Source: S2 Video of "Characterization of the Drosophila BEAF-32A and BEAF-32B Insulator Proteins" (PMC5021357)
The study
The authors characterise the two forms of the Drosophila insulator protein BEAF. They map which parts bind each other, test which parts are needed in flies, and film fluorescently tagged BEAF in living embryos during mitosis.

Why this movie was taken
It is a comparison movie for the tagged BEAF films and shows no BEAF. A living, dechorionated Drosophila embryo at the syncytial stage (nuclei dividing before cells form) carries a transgene for histone H2Av fused to mRFP. Red is H2Av-mRFP, a chromatin marker; it is the only channel and there is one panel. It was filmed on an inverted Leica confocal with a 40x oil lens and 543 nm laser. The printed clock runs from 0 to 900 s over 91 frames, about 10 s per frame; the methods give intervals of 20, 30 or 40 s, so the exact interval is unsure. No scale bar is given.

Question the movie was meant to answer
Where is the H2Av-mRFP signal at each stage of the nuclear division cycle, and how much red background is there elsewhere in the embryo?

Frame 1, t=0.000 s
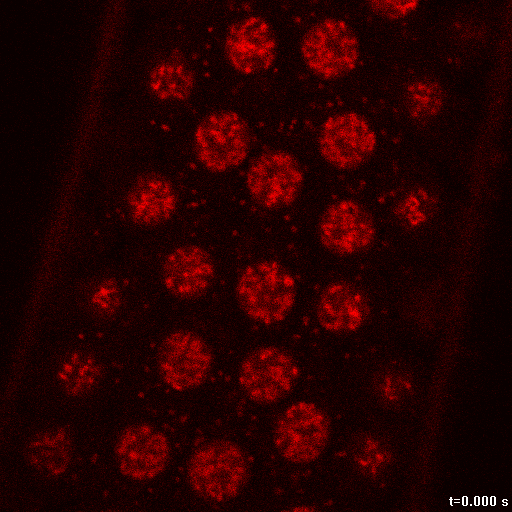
The embryo is a syncytium: its nuclei share one cytoplasm and, in work on other embryos at this stage, alternate quickly between S phase and mitosis with almost no gap phases, driven by cyclin-Cdk1 activity that can sweep across the surface as a wave. H2Av is a histone variant built into nucleosomes, so H2Av-mRFP should stay on DNA even when the nuclear envelope becomes permeable and many nuclear proteins disperse. That makes this film a chromatin reference for the BEAF movies, and a test of how much histone signal lies outside chromosomes.

Here the nuclei are in prophase. H2Av-mRFP fills large, round, separate territories, but as a coarse mottle of bright clumps, short strands and dim gaps, as expected when chromatin is already compacting; no metaphase plates or separating sets are present. All nuclei look similar, as expected from a shared cytoplasm, and those along the flanks probably look smaller and dimmer because the surface curves away from the optical section. Their wide spacing suggests one of the earlier cortical cycles, but without a scale the cycle cannot be fixed.

The cytoplasm is dim apart from numerous small puncta between nuclei. These are probably lipid droplets, which hold maternal H2Av in fly embryos and carry H2Av-mRFP (PMC6089599), although autofluorescent granules cannot be excluded.

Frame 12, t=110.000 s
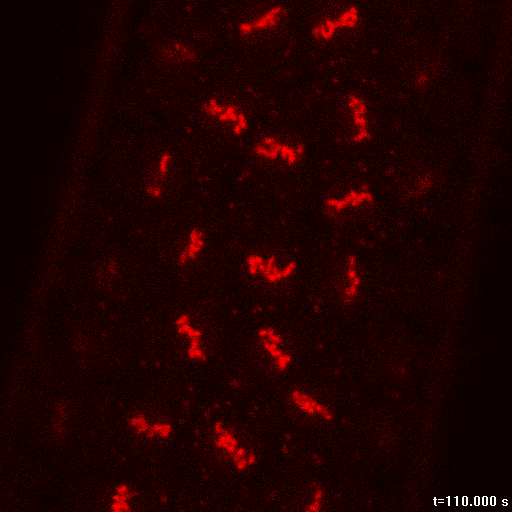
The nuclei have gone from prophase into metaphase almost together, which fits a shared cytoplasm with high cyclin-Cdk1 activity. Condensin probably drove the first step: within 20-40 s the H2Av-mRFP mottle resolved into thick threads. By about 60 s the round territories had collapsed and many chromosome sets were flattening into plates, while a few remained clumped. This is when spindle microtubules would capture kinetochores through the partly opened envelope, although neither is labelled. From about 70 s the plates tightened only slightly, and no sisters have separated, consistent with a checkpoint still holding back anaphase. Most plates are edge-on, so their spindles should lie roughly parallel to the embryo surface.

The whole array also starts to drift along the embryo's long axis at about 40-50 s, fastest at 70-100 s, covering roughly half a nuclear diameter by 110 s. Collective movement after metaphase onset is known in other fly embryos (PMC3813724).

Most H2Av-mRFP stays on the chromosomes, but the diffuse cytoplasmic haze rises by about a fifth between 0 and 40-50 s, as the territories break up, then holds. A small unbound nuclear pool probably escapes as envelopes become permeable. Cytoplasmic puncta thin out from about 60 s, though a shifted optical section could contribute. These durations depend on the uncertain clock.

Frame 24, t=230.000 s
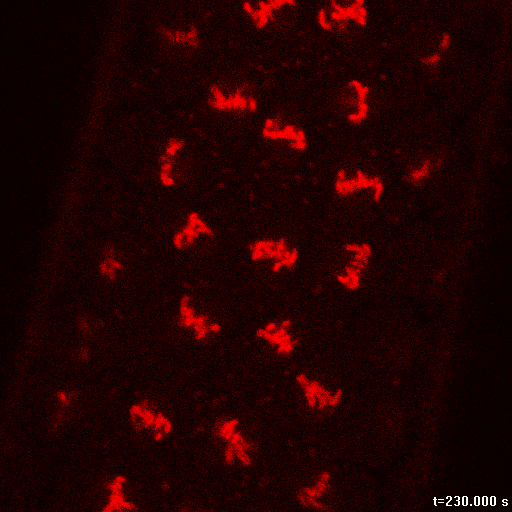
The nuclei stay in metaphase through almost all of this interval. Every chromosome set remains a single plate with no gap between sisters, so the anaphase-promoting complex has probably not yet triggered full cohesin cleavage. The plates have now held for about 160 s by the printed clock. Another H2Av-mRFP embryo from this study, filmed every 30 s, held its plates for a similar time, about 150 s, so this need not be a delay from checkpoint, cold or imaging stress.

The plates are not static. Several pivot gradually and bend, and chromosome arms stand out more clearly, giving some plates a comb-like or C-shaped outline by 190-230 s. Centromeres are probably held near the spindle equator while the freer arms are pushed outward. At 230 s one or two plates also thicken, perhaps the first pull on sister centromeres. The common drift along the embryo continues but fades, almost stopping by 220 s, suggesting that the shared cortex or cytoplasm reaches a new balance. Because flank sets brighten at the same time, a changed optical section may explain some of the apparent broadening.

H2Av-mRFP remains on chromosomes; the cytoplasmic haze stays nearly level and the puncta become scarce.

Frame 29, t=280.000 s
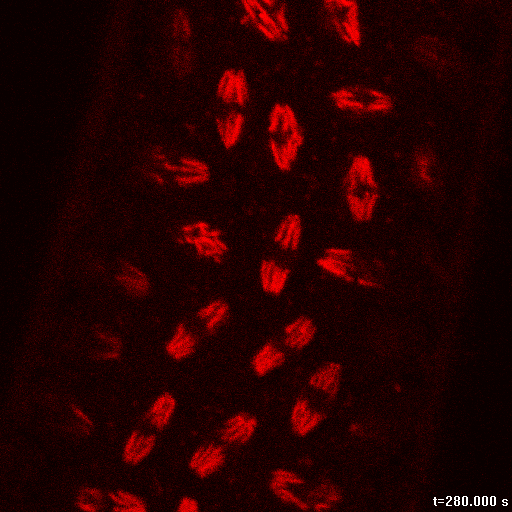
The embryo has entered anaphase: the APC/C has presumably become active, so separase can cut cohesin and spindle microtubules can pull the sisters apart. Plates widen at 240-250 s and open into spindle-shaped sets by 260 s; by 280 s many nuclei have two daughter sets with a clear gap. The sets taper toward the poles and long strands trail toward the equator, as expected if centromeres lead and arms follow. Daughters part across the former plates and mostly within the optical section, supporting spindles lying parallel to the surface; a few half-dim pairs are probably tilted.

Onset is not quite simultaneous. Several neighbours in one region lead, others are still bridged by arms at 280 s, and one set lags about 20 s behind those beside it. This fits a mitotic wave with local variation.

H2Av-mRFP stays on the separating chromatids, without a clear rise in cytoplasmic signal.

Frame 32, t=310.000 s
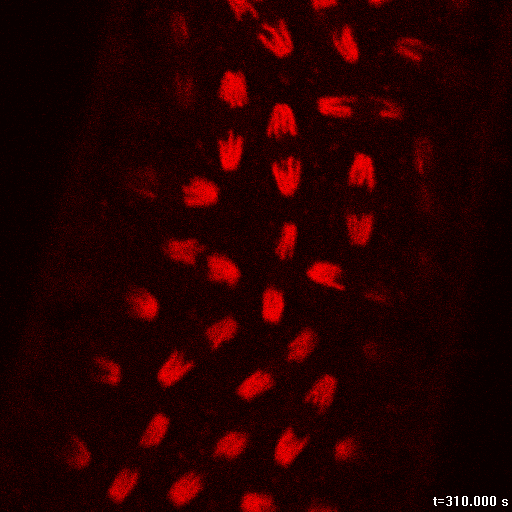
The embryo completes sister separation and moves through late anaphase. Daughter sets that were bridged by arms at 280 s are now clear of each other, and even the laggard parts by 310 s, so the delay was probably local timing, not failed separation. Centre-to-centre distance grows by roughly 40% in several pairs, and their outer ends also move apart. Chromosomes are being drawn poleward, probably with spindle elongation by sliding midzone microtubules, but unlabelled poles prevent separating the two.

Trailing arms are drawn in behind the leading centromeres. Earlier-dividing nuclei become compact, nearly solid blocks, while later neighbours keep V-shaped or comb-like tails, preserving the regional order of the mitotic wave. No obvious bridges remain in the well-focused pairs.

The whole array also picks up speed along the embryo, toward the earlier-dividing end and opposite to its metaphase drift; sets at that end move more than twice as far as those at the other. Anaphase spindles pushing on the shared cortex could drive this (collective movement after anaphase onset is known in other embryos, PMC3813724), although neither is labelled.

H2Av-mRFP stays on the chromosomes, including through this separation; no round daughter nuclei have formed yet.

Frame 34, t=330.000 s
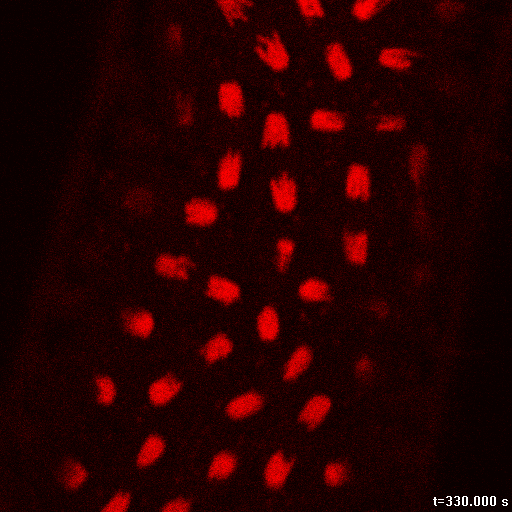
The embryo is passing from late anaphase toward telophase. Most daughter chromosome sets have drawn in their trailing arms and packed them into smooth ovals or short blocks. Separation continues but has slowed: centre-to-centre distance grows by only about 10-15% in clear pairs. Because the outer ends still move apart, spindle elongation probably contributes alongside the arms catching up with their centromeres.

The regional order persists: earlier dividers are nearly featureless ovals, whereas later ones still show combs or forks, and one small set keeps a narrow tail toward its sister without bridging the gap. Falling Cdk1 activity may now be allowing envelope rebuilding, but the ovals are not yet expanding as decondensing nuclei would.

All sets drift the same way along the embryo, those toward the leading end nearly twice as far. This gradient suggests shared cytoplasm is flowing or stretching, more than simple stage drift. H2Av-mRFP remains on chromatin, with little cytoplasmic signal.

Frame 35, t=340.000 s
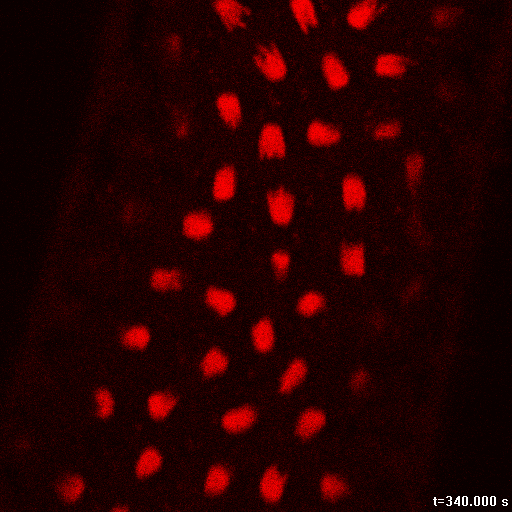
The embryo is now moving into telophase. Poleward separation is nearly finished: centre-to-centre distance in clear sister pairs grows by only about 0-5%, so anaphase spindle elongation is probably close to its limit. The main change is within each daughter set, where trailing chromosome arms are still gathering behind their centromeres. A forked set becomes a blunt block, the small tailed set shortens its tail, and several ovals become rounder or slightly smaller. This favours continued packing over decondensation; no set is swelling as a nucleus importing proteins through a rebuilt envelope would.

Later dividers still show combs or forks, so the wave's order persists. One dim flank set keeps a thin tail toward its sister, but it is too far out of focus to call a chromatin bridge. The common drift continues with its gradient intact: sets toward the leading, earlier-dividing end move about 1.5 times as far, stretching the array by roughly 1% in 10 s. H2Av-mRFP remains on chromosomes, with little cytoplasmic signal.

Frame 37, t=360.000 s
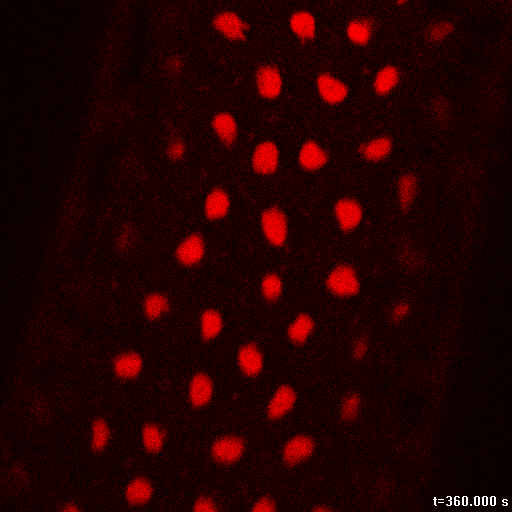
The embryo is now in telophase across most of the field: the chromosome arms have been gathered in, and nearly all daughter sets are smooth ovals. Several combed sets lose their teeth by 360 s, and the small tailed set absorbs its tail. The out-of-focus flank set also shortens its tail, which argues against a lasting bridge. Sister distances mostly change by only a few percent, so poleward travel is close to finished. The later-dividing end still has one forked set, preserving the wave's order.

Several ovals also change their long-axis direction independently. Spindle pulling may be weakening as microtubules rearrange, although gathering arms could shift the outline too. Nuclear envelopes may be reforming, but no set clearly swells or decondenses.

The common drift is still rapid and about twice as large at its leading end, stretching the array by nearly 4% in 20 s. Cytoplasmic flow linked to mitotic waves is known in other fly embryos and may contribute. H2Av-mRFP remains on chromatin.

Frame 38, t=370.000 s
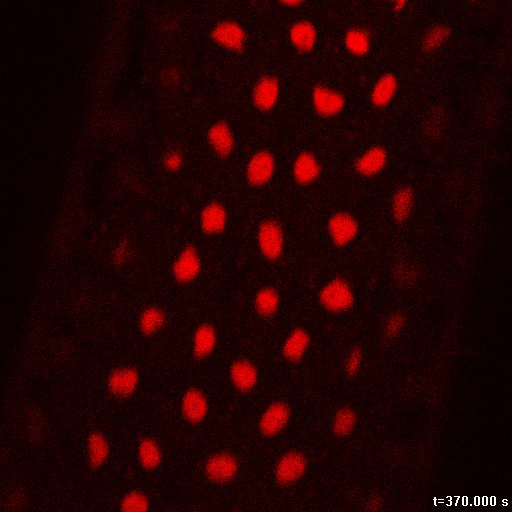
The embryo remains in telophase, and the last chromosome arms in the well-focused field are being gathered in. The forked set at the later-dividing end is now a blunt block with one corner, and its neighbour has absorbed a short tail. A jagged set just entering view at that end suggests the mitotic wave's order still holds. Elsewhere the ovals change little: a few look slightly broader or rounder and one becomes teardrop-shaped, probably from turning or a shifted optical section. I see no consistent swelling, so nuclear import and decondensation are not yet evident, even if envelopes are reforming.

All daughter sets keep drifting together, about 1.6 times as far toward the leading end, so their array lengthens by about 2%. This fits cytoplasm being stretched along the embryo, and means that some of the few-percent sister separation I credited to late spindle elongation may be passive. H2Av-mRFP stays on chromatin, without a clear cytoplasmic rise.

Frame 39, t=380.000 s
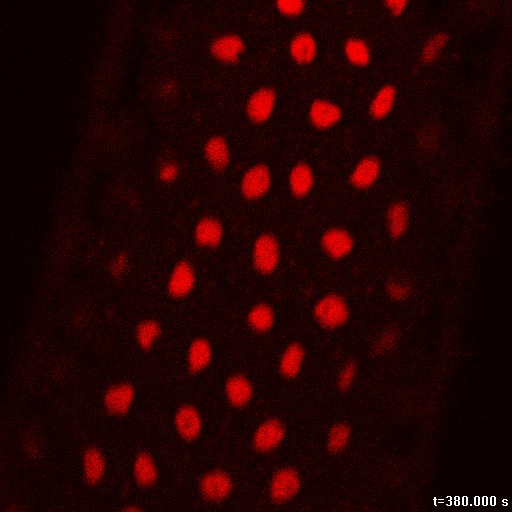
The embryo is in late telophase, and its packed daughter sets are probably beginning to remodel toward interphase nuclei, though the evidence is still patchy. Several sets that were nearly uniform at 370 s now have a dent in one side or a slightly dimmer centre, most clearly the large rounded one on the right side of the field, which also looks a little broader. As Cdk1 activity falls and envelopes reseal, chromatin would loosen and import would enlarge the nucleus. A hollow or dish-shaped chromosome mass, seen after the arms are gathered in, could give the same look, as could a shifted optical section. Other sets keep their size or narrow, so swelling is not general.

At the later-dividing end, one set has a new notch and the set entering view is still irregular, consistent with the wave's order. All sets drift onward, about 1.5 times as far toward the leading end, so stretching of the array continues. H2Av-mRFP shows no cytoplasmic rise.

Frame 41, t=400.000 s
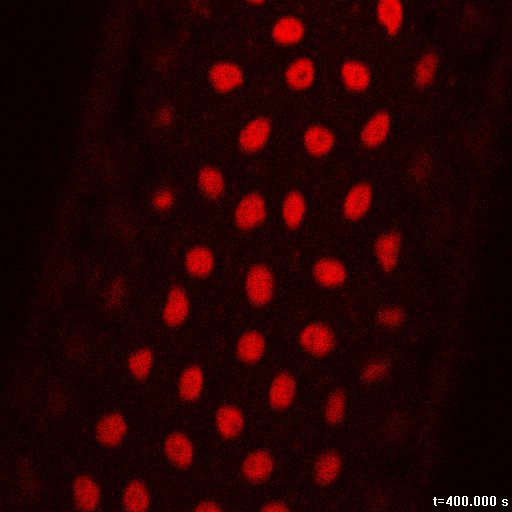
The embryo's daughter sets are rounding into young nuclei, and evidence for the telophase-to-interphase transition is less patchy than at 380 s. The dents largely fill: a notched set near the middle becomes a smooth oval, a triangular one rounds up, and the notch at the later-dividing end shrinks to a small corner. Most sets are now modestly larger, by about 15% in area, with slightly dimmer, grainier H2Av-mRFP, as expected if chromatin is loosening and resealed envelopes are importing protein. Some still barely change, and focus could contribute.

A dim centre persists in one later-dividing nucleus through the interval and becomes clearer in two neighbours. It may be a gap in a ring- or cup-shaped chromosome mass, or a space opening as chromatin relaxes. The set just entering view keeps a tail, preserving the wave's order.

The drift is at its fastest, but its gradient is weakening: the leading end now moves only about 1.2 times as far as the other, so the array still lengthens by about 1% while stretching slows. H2Av-mRFP shows no clear cytoplasmic rise.

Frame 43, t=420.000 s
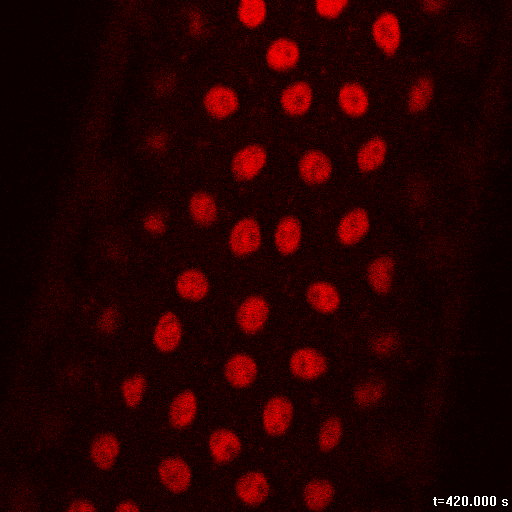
The embryo is now moving from telophase into early interphase, with nuclear swelling that is more general than at 400 s. Elongated nuclei fatten across their short axis with little gain in length, a cornered one rounds off, and many clear nuclei gain roughly 10-20% in area. H2Av-mRFP becomes dimmer and grainier within them, as expected if the same chromatin spreads through a larger volume while resealed envelopes import protein. Nuclei at the later-dividing end remain brighter, consistent with the mitotic wave, though surface curvature could contribute. The newest arrival there has shortened its tail but is still tapered.

The dim centre seen earlier persists and moves with its nucleus, while neighbours and several earlier-dividing nuclei show similar, often off-centre spots. These are probably chromatin-poor spaces left as the packed mass opens; a forming nucleolus seems less likely at such an early cycle, but no marker tests this.

Bulk drift stays nearly uniform, and H2Av-mRFP shows no clear cytoplasmic rise.

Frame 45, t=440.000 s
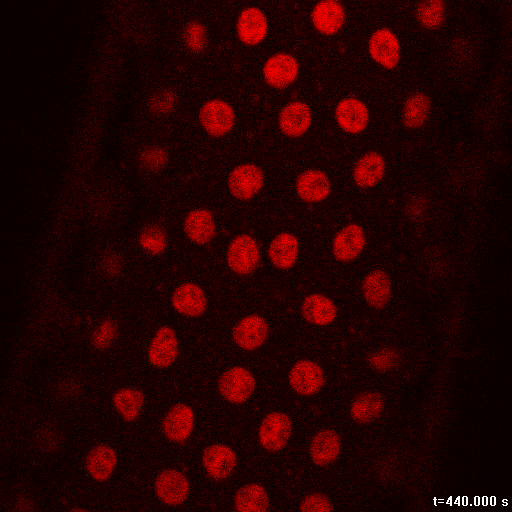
The embryo continues into early interphase, and its nuclei are rounding as they grow. This is their fastest swelling so far: clear ones gain roughly 20% in area over 20 s. Elongated ones fill out mainly across their short axis, and one near the earlier-dividing end widens by about a third with almost no added length; nuclei that are already round also enlarge. Import through resealed envelopes probably drives the swelling, and the envelope and its lamina may be smoothing the outline. H2Av-mRFP is dimmer and finer-grained in many nuclei, consistent with chromatin spreading through a larger volume. A few nuclei keep a corner or taper, including the most recent arrivals at the later-dividing end. Flank nuclei also enlarge and brighten, which may partly reflect a changed optical section.

Some dim spots become shallower while others persist off-centre, which favours gaps closing as chromatin loosens, though nucleoli remain untested.

The drift is now slightly smaller at its leading end, so the array has stopped stretching and may be relaxing. H2Av-mRFP stays nuclear, with only faint cytoplasmic haze and puncta.

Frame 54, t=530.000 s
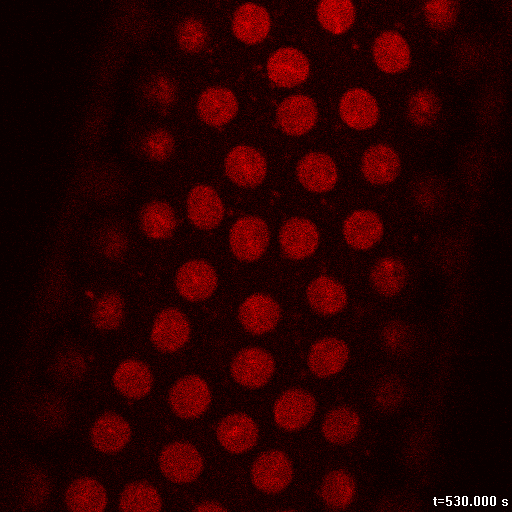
The embryo is now well into interphase: its nuclei swell steadily, and most clear ones gain roughly 40-50% in area and become nearly round by 530 s. Import through resealed envelopes probably drives this, with DNA replication likely under way but unmarked. H2Av-mRFP dims and spreads into a fine, almost uniform grain, as expected from decondensing chromatin in a larger volume, though bleaching may contribute. Most dim spots fade, which supports closing chromatin gaps over lasting nucleoli. Later-dividing nuclei remain slightly brighter.

The shared drift slows, stops around 460-480 s and reverses. Nuclei at the former leading end travel back farthest, so the array shortens by about 5%, recovering earlier stretch. In other fly embryos, nuclei make similar out-and-back movements after mitosis, attributed to spindle-driven displacement and elastic return of the actin-rich cortex. That may apply here, but neither is labelled.

H2Av-mRFP remains mainly nuclear, with a few small cytoplasmic puncta.

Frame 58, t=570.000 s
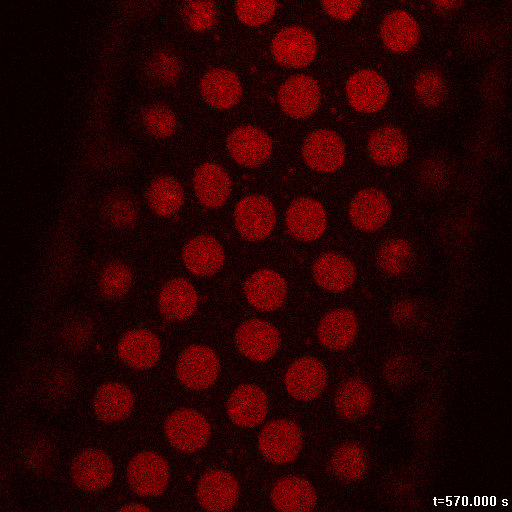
The embryo remains in interphase, and its nuclei are still growing, but more slowly. Most clear nuclei gain only about 5-10% in area over these 40 s and are now close to round, although one near the flank stays distinctly oval. Import through rebuilt envelopes probably continues as the nuclei approach their interphase size. H2Av-mRFP is an almost even grain. The occasional bright spots within it, such as one that blurs away in a later-dividing nucleus, are too inconsistent to be called condensing chromatin. DNA replication is probably under way, since early cycles are mostly S phase, but nothing here marks it.

The nuclei keep travelling back at a fairly steady pace, about 1.7 times as far at the former leading end, so the array shortens by another 3%. Continued elastic recoil of the cortex or cytoplasmic return flow could produce this gradient. A small shared sideways shift could come from the whole embryo moving.

The diffuse cytoplasmic H2Av-mRFP signal, level since early mitosis, begins to fade. In other fly embryos H2Av moves steadily from cytoplasm into nuclei and is trapped on DNA (PMC6089599), so import is the likely reason. Small puncta remain.

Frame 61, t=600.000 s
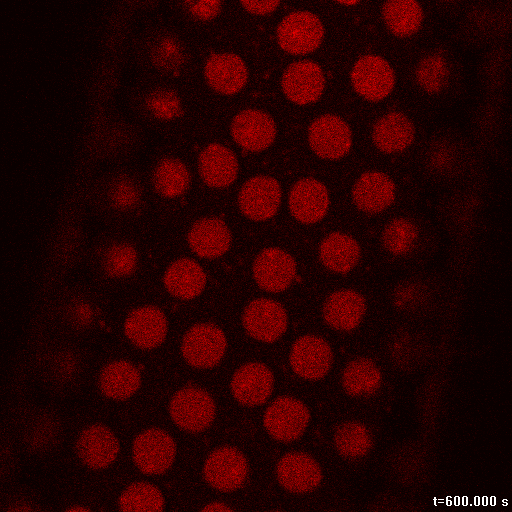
The embryo stays in interphase, and nuclear swelling has nearly stopped: most clear nuclei gain no more than a few percent in area, close to measurement error. One mid-field nucleus rounds up from a slight oval, while the oval one near the flank fills out only a little. Nuclear volume may be approaching a limit set by available cytoplasmic components and DNA content. H2Av-mRFP remains an even grain without threads, so chromosome condensation for the next mitosis is not yet evident. This would suit ongoing S phase, which nothing here marks.

The return movement has not slowed. All nuclei keep moving back, about 1.6 times as far at the former leading end, and the array shortens by another 2% or so, so the cortex or cytoplasm is probably still recoiling.

The cytoplasmic H2Av-mRFP haze keeps fading even though swelling has almost ended, so histone import probably continues. Puncta shift between nuclei, one now lying against a nuclear edge, but the film cannot show whether histone passes from them into nuclei.

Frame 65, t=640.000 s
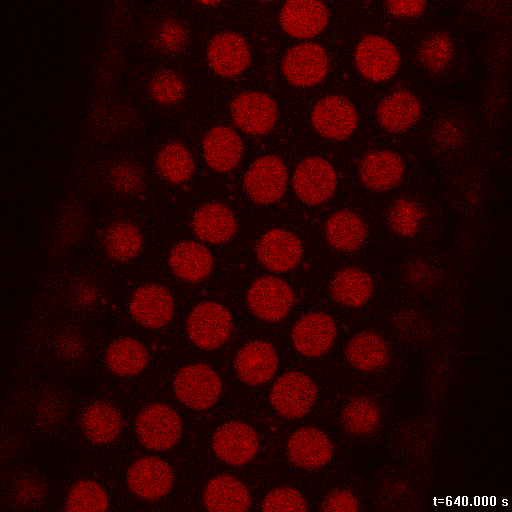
The embryo remains in interphase, with its nuclei near a size plateau. Clear ones gain at most a few percent in area, although some outlines change, including one toward the right flank that becomes a flattened oval. S phase may be continuing unmarked.

Most nuclei keep an even H2Av-mRFP grain, without the threads of prophase. One nucleus in the earlier-dividing half, however, holds an off-centre bright patch throughout the interval, faint at 600 s and clearest at 630-640 s. It may be compact heterochromatin or a fold in the nucleus; early condensation is less convincing because neighbours lack a matching lasting patch.

The return movement continues, about 1.4 times as far at the former leading end, and the array shortens by about 2%. It now slows, by roughly a third in mid-field after 610 s, as expected if recoil of a stretched cortex or cytoplasm is spending itself, while a small sideways shift may be whole-embryo movement. Cytoplasmic H2Av-mRFP haze declines further, with scattered puncta, consistent with continued uptake into nuclei.

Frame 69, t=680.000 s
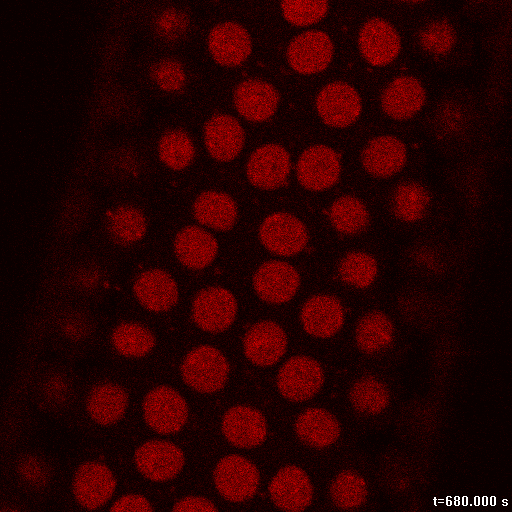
The embryo is still in interphase, and its nuclei are scarcely growing: clear ones match their size at 640 s within measurement error. H2Av-mRFP remains a nearly even grain without threads, so condensation for the next mitosis is not yet visible and S phase may be continuing unmarked.

The bright patch in the one earlier-dividing nucleus softens after about 650 s but is still brighter than anything lasting in its neighbours at 680 s. Its slow fading without matching changes nearby weakens the case for early condensation; a fold flattening or the nucleus turning, perhaps carrying a compact region partly out of focus, fits better. Several nuclei become slightly oval along different axes, so local forces, perhaps from centrosomal microtubules, or tilting are likelier than one uniform squeeze.

All nuclei keep moving back, about 1.6 times as far at the former leading end but more slowly than before, and the array shortens by another 2%, so recoil probably continues. Sideways movement is also greater at that end, so it is not just a whole-embryo shift; some rotation or flow must contribute. The cytoplasmic H2Av-mRFP haze is still fading.

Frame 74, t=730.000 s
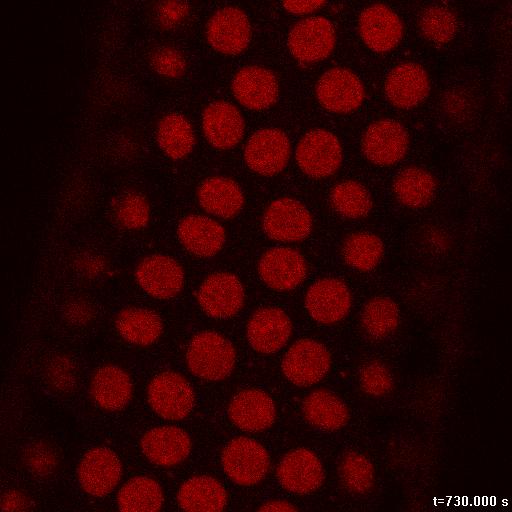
The embryo remains in interphase, with no chromatin threads or large clumps to mark a new prophase, and any S phase continues unmarked. The H2Av-mRFP grain is only slightly less even than at 680 s, though its faint patches now begin to persist between successive frames. Many well-focused nuclei are about 5% larger in area than at 680 s. This is close to measurement error, but since 530 s nuclei have gained about 20% in area with their average brightness almost unchanged, while the cytoplasmic haze has lost roughly a third of its strength. Together these favour continuing import of H2Av from cytoplasm to chromatin. One of two close neighbours in mid-field changes from nearly round to oval, consistent with local cytoskeletal forces or tilting.

The nuclei keep travelling back, gradually slowing, and the former leading end now moves only about 1.3 times as far as the other, down from about 1.6; the array shortens by about 1%. The elastic recoil is probably nearing its end, leaving mostly bulk movement. Sideways motion is clear at that end and almost absent at the other, which again points to slight rotation or shear flow.

Scattered cytoplasmic puncta remain.

